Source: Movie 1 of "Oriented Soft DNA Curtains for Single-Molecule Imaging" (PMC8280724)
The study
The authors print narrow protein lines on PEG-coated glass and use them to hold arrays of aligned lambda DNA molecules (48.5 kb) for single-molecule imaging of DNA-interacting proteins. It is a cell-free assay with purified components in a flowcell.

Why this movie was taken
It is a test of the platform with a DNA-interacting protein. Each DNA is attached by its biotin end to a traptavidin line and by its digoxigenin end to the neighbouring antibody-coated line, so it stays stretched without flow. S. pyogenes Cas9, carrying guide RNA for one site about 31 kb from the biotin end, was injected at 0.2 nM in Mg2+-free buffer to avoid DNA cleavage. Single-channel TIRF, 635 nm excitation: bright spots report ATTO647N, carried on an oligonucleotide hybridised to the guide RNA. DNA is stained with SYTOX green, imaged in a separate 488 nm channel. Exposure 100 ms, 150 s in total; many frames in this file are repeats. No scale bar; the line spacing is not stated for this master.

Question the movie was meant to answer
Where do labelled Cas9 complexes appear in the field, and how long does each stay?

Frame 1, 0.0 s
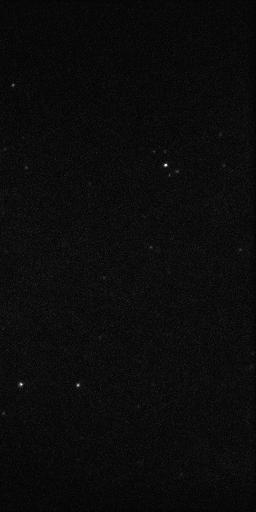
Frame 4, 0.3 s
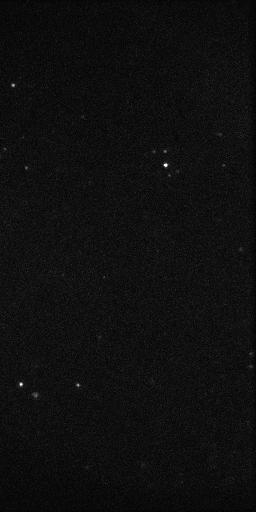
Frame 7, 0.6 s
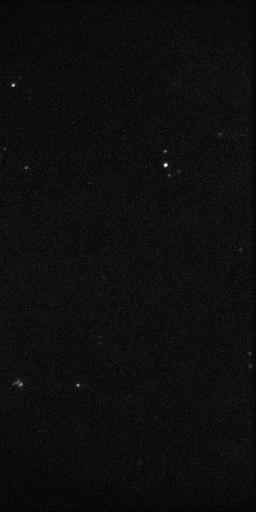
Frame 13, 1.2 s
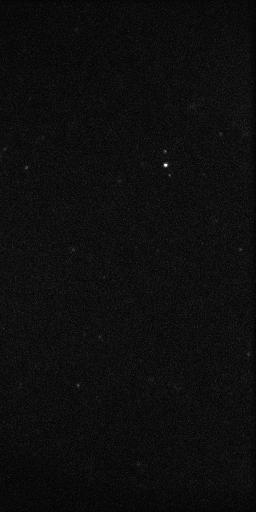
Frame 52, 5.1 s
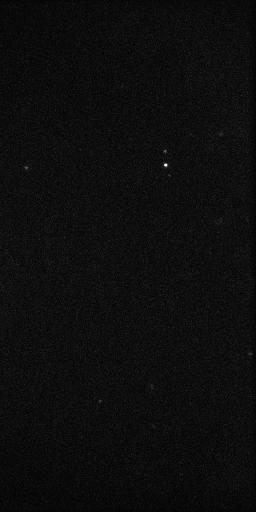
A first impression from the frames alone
The wandering complexes may be among the longest DNA-bound holds in the field. Seen: diffuse signals return around the same few places across most of the movie. The lower-edge one is visible at 0.3, 0.6, 1.2, 17.1, 51.1, 68.5, 89.0 and 126.9 s at slightly shifted positions, and the lower-field one from 5.1 to 115.6 s. The notes treat these mainly as markers of loose DNA and leave them out of the dwell list. Inference: a compact emitter roaming about a fixed anchor is hard to explain by sticking to glass, so these may be better evidence for stable DNA binding than motionless spots. If one complex persists, the hold exceeds two minutes. Entering and leaving the evanescent field would explain both the gaps and slow bleaching. Rebinding to the same loose DNA, or a complex flexibly tethered to the protein line, remains possible.

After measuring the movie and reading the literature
Wandering Cas9 signals persist, probably on loose DNA
At four of six places in the film, labelled Cas9 signals jitter within about half a micrometre of a fixed point for essentially all of 150 s, as expected for protein on DNA that is tied down but not stretched; the film cannot show that the tether is DNA or that one molecule stays throughout.

What this file cannot test comes first. It has no DNA image, flow, washout or DNase, so the DNA tether and the number of molecules at each site are inferred.

A DNA anchored to glass but left slack should carry a bound protein about in a thermal cloud around its anchor. The first reader saw diffuse signals returning to the same places and proposed long holds on such DNA.

The signals are real. Variance maps show six clouds, including every place named; the 'lower-edge' site is two neighbours. Five contain a spot in 21-42% of frames, against 0.2-1.4% in blank areas.

Four of six sit on the printed lines, whose 81.3 px spacing fits the 13 um master. Brief events elsewhere draw stretched DNAs between the same lines, and the paper's no-flow images show unstretched DNA as blobs on lines. The five clouds that could be fitted spread over 440-540 nm, far too wide for a protein linker and right for roughly 17-26 kb of slack DNA. Glass sticking, defocus and free Cas9 do not fit.

Four of six clouds keep signal in every 15 s bin; one goes dark about 90-105 s and returns; one ends at about 48 s. Brief visits occupy at most 6% of frames on 16 stretched segments, so five clouds are 3.4-6.8 times busier. Simulated exchange with equal on and off times of 1-5 s fails at the four persistent sites.

Several results count against one complex per site. Fast exchange with gaps of a fraction of a second still fits the traces, although it needs over ten times the arrival rate seen on stretched DNA. Two of the four persistent sites are less steady than shuffled frames. Mean brightness is above what a simple chain in a thin evanescent field gives, leaving room for deep illumination or several complexes. One lower-edge site has an uncertain baseline. Slower bleaching by leaving the field is untested and unneeded, since immobile dye lasts about 173 s.

The paper already reports target holds up to the full 150 s, but only on DNAs marked at both ends. What remains new is narrow: four sites in one film, outside that analysis, also stay occupied. Long Cas9 holding without stretching is expected. A simultaneous DNA image, flow and an unlabelled chase would settle it.

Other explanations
(a) Rapid rebinding to one loose DNA: about 15%. For: traces allow sub-second gaps, and R221 turns over. Against: needs over ten times the arrival rate seen on stretched segments.
(b) Several loose DNAs or several complexes at one anchor: about 30%, compatible with long occupancy. For: mean brightness too high for a thin field, LE1 and LF unsteady. Against: double spots in 0-4 frames per site.
(c) Complex flexibly tethered to the protein line: below 3%; a protein or PEG linker spans tens of nanometres at most (established knowledge).
(d) Stuck on glass or defocused: below 3%; compact spots move between frames.
(e) Free Cas9 passing by: below 1%; blank discs 0.2-1.4%.
(f) Slow bleaching through leaving the evanescent field: untested. Immobile dye already lasts about 173 s, so it is not needed.

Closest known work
Nearest, opened: PMC8280724 (source). Same movie and same minute-scale Cas9 holds on stretched DNA; left as new is only that 4 of 6 wandering sites, outside its analysis, also carry signal for about 150 s.

PMC10210056 (opened, passages): review; SpCas9 stays on cleaved targets for hours; single- and double-tethered curtains. Differs: no clouds on slack DNA in the passages read.
PMC12377632 (opened, passages): quantum dot on the free end of tethered lambda DNA in TIRF; equilibrium motion in simulation. Same physics; no Cas9, flow-stretched.
PMC6050341 (opened, passages): Cas12a searching along DNA, with drift on single-tethered lambda DNA versus flow including zero. Differs: search, not hold.
PMC13398501 (opened, passages): later flow-stretch protocol with dCas9 and the same guide; no loose-DNA dwell analysis in the passages read.
PMC5027287 (abstract only): dissociation below 0.006 per s on matched short DNA, so long holds without stretching are expected.
PMC8653695 (abstract only): Cas12a off-target binding rises with mechanical distortion.
PMC4106473: not in the open collection.

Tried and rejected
Target versus off-target from cloud width: 31.1 kb predicts 594 nm and 17.4 kb predicts 444 nm, but the clouds are heterogeneous and surface and SYTOX effects are unknown.
Off-line clouds UP and T83: phase 0.33-0.34 between lines, matching the target only if the biotin end is at the lower line; a long stay at (78,356) is at 0.67. Orientation unresolved.
Following paths inside clouds: positions mostly decorrelate by 0.3 s.
Excluding gaps of 3 s or less by the shuffle test: power 0.13-0.92. Rebinding simulation excluded only slower exchange.
Aperture level as absolute proof at LE2: edge offsets reach 67 counts.

